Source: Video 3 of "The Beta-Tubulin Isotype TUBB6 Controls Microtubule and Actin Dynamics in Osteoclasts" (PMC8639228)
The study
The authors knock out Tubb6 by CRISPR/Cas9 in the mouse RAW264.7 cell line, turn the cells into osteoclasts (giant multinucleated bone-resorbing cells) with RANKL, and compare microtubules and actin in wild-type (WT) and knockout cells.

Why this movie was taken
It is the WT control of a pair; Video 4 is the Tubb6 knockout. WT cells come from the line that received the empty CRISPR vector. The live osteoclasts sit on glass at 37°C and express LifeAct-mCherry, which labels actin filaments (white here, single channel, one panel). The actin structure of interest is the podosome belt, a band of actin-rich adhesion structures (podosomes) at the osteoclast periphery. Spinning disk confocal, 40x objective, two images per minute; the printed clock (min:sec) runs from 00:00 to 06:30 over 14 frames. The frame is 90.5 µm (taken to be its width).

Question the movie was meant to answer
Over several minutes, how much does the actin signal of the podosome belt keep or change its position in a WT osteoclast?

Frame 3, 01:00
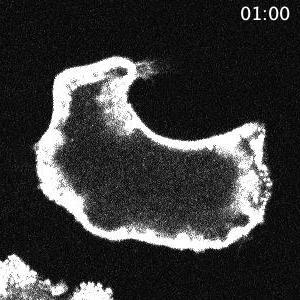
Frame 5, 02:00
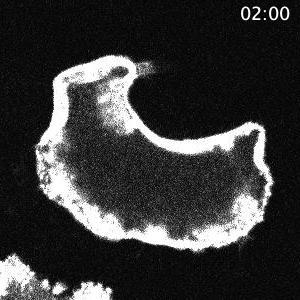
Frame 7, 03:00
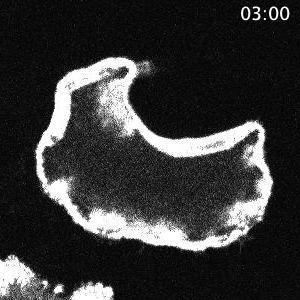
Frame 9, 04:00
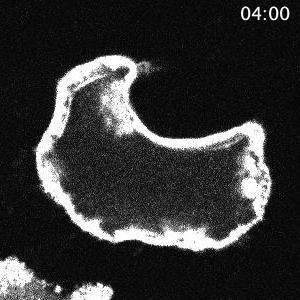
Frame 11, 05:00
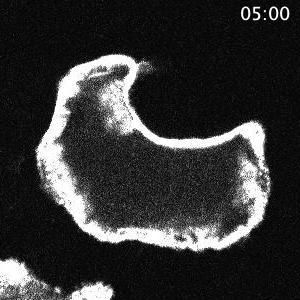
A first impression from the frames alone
The concave belt splits lengthwise into two parallel actin bands, and only the inner one is lost. Seen: the belt thickens inward with a sharp inner margin (01:30-03:00). A dim streak opens inside it at 03:00, and at 03:30 two smooth parallel bands run along much of the edge. By 04:00 the inner one has gone except near the opposite end, so it seems to be lost progressively along its length. The two ends and the convex side instead remodel as ragged, diffuse clusters, and the ends lose the outer rim first. Inference: the same turnover may have two modes. On the smooth concave edge an inward front advances almost in register, leaves a cleared zone behind it and dies, while the rim is protected. Elsewhere the rim itself is consumed. Edge tension, curvature or membrane height could select the mode. The notes describe the gap, but not the parallel splitting or the contrast between sharp and diffuse fronts as a difference in mode.

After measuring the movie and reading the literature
Actin belt splits lengthwise; inner strip is lost
In one bone-eating cell the actin belt along an inward-curved edge thickened, split once into two parallel strips and lost the inner one; a similar split on a nearly straight edge of the same cell means inward curving is not required, but the cause is untested.

An osteoclast on glass is bounded by a belt of podosomes that is constantly rebuilt. What cannot be settled comes first: there is one cell, one complete split-and-loss event, no z-stack, clipped brightness and 30 s sampling, so neither mechanism nor control by edge shape can be established.

The event itself is seen. After unwrapping the edge, the concave belt widens from 2.9 to 5.4 um by 03:00 and is back to 2.7 um by 04:30. Over about half the stretch the inner margin advances at 1.0-1.6 um/min; over the other half a ragged cluster was already present. A gap opens about 3 um inside the edge; at 03:30 outer, gap and inner grey values are 247, 113 and 136. By 04:00 the inner strip remains only near the opposite end. The gap spans about 13 um, the only one of 10 um or more that the automated test found. The less saturated Figure 4A panel shows the dim interior between bright margins at 3 min, so clipping did not create the split.

The idea of a separate concave mode is neither established nor dismissed. In its favour, rim signal is lost more at convex positions (rho 0.38, P=0.034). Against it, front sharpness does not follow curvature, and a smooth split appears on the nearly straight arm edge. Concavity is thus not required. In the arm, however, the belt was already wide and did not advance first, so the two splits may not be the same process.

My preferred account is local inward assembly followed by disassembly of the interior and then of the inner band. I had considered a belt-wide recurrent wave. Against a matched random null, recurrence holds in 2 of 5 segments, bottom and right end, not corrected for five tests; it fails on the left side, the arm and the splitting stretch itself. The concave belt begins to thicken again by 06:30, but a second peak was not filmed.

The source text, in the passages searched, reports overlap and podosome life span only. Its Figure 4 and Supplementary Figure 4 print the widened belt, the arm split and a second wild-type cell with double lines, unannotated. Nearest in the literature, PMC5550915 reports travelling actin waves and occasional directional flow in osteoclast belts; what is left is the lengthwise split with loss of the inner band. A key paper on sealing zone dynamics could not be read. Video 4 was not decisive and Videos 5 and 6 cannot test this. I score it a new case of a known kind.

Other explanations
(1) Curvature, tension or membrane height selects a separate mode: about 20%. For: rim loss rises with convexity, rho 0.38, P=0.034 by circular-shift test on the edge-following rim; the only >=10 um gap lies on a concave edge; fronts there are sharpest. Against: sharpness against curvature rho -0.05 by blocks and -0.21, P=0.19 by shift test; a smooth split with an inner band occurs on the nearly straight arm edge (curvature -0.007 to 0.014 at s=99-102); the most concave stretch (128-142 um, -0.08) carries a diffuse cloud and no scored split, although it was excluded from the automated test. One cell with one long concave edge cannot separate curvature from position. Tension and height are untested. (2) Membrane fold or focal-height change: about 15%. No z-stack. Against: the band grows continuously out of the belt and neighbouring edges stay in focus. (3) Display clipping: about 4% as sole cause. It hides when the gap starts, but the less saturated Fig. 4A panel at 3 min shows a dim interior between two brighter margins. (4) A pre-existing second podosome row or cluster sliding along the edge from the opposite end: about 6%. For: a ragged cluster occupies s=160-168 from 00:00 to 01:30. Against: at s=148-158 the belt starts thin and widens with no separate row.

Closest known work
Nearest opened: PMC5550915. Same cell type on glass, EGFP-actin at 4 s: occasional short-lived directional actin flow in podosome belts (n=84), travelling ventral actin waves in osteoclasts, oscillation in belts (citing Destaing 2003) and a 1-3 min period in the zipper-like structure. LEFT AS NEW: lengthwise splitting of a peripheral belt into two actin bands with loss of only the inner one; not found in the passages I read. PMC7140849: model and summary of podosome rings moving about 1-2 um/min by assembly at one margin and decay at the other, and concentric actin doublets; its curvature is membrane curvature, not cell-edge shape, and its rings move outward. PMC5070766: outer-rim assembly, inner-rim disassembly. PMC5979552: review of actin flow/waves and crescent sealing zones. PMC1779809: 2-3 um actin belt flanked by two paxillin lines, one actin band. PMC12111861: review, rosette oscillation 2-4 min. PMC9255968: locally synchronous cores. PMC10834693: no splitting found. Not readable: PMC5347972, Batsir et al. 2017, sealing zone dynamics. PMC10482382 and PMC12527913, edge-curvature modes in other cells: openings only.

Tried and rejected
Claim of general recurrence every 3-4 min: narrowed after the AR(1) null, 2 of 5 segments pass, and not the splitting stretch. Claim that the arm split follows the same inward front: dropped, thickness there shows no advance. Curvature against sharpness: no relation. Curvature against rim loss: positive and kept as evidence for the rival. Fixed-reference rim-loss score: flags 0.72 of the concave edge in one frame because the edge itself shifts, so replaced by the edge-following score. Automated length test for splits: finds the concave event, but misses the arm split visible by eye in a check and scores short holes elsewhere (s=91-97, 186-194, 1-6, 40-44), so its absences do not count. Automated KO test: flags curls and holes, mask area varies 25,935-37,068 px; rejected. Thickness capped at 8 um, so right-end amplitudes are underestimated. Drift excluded.

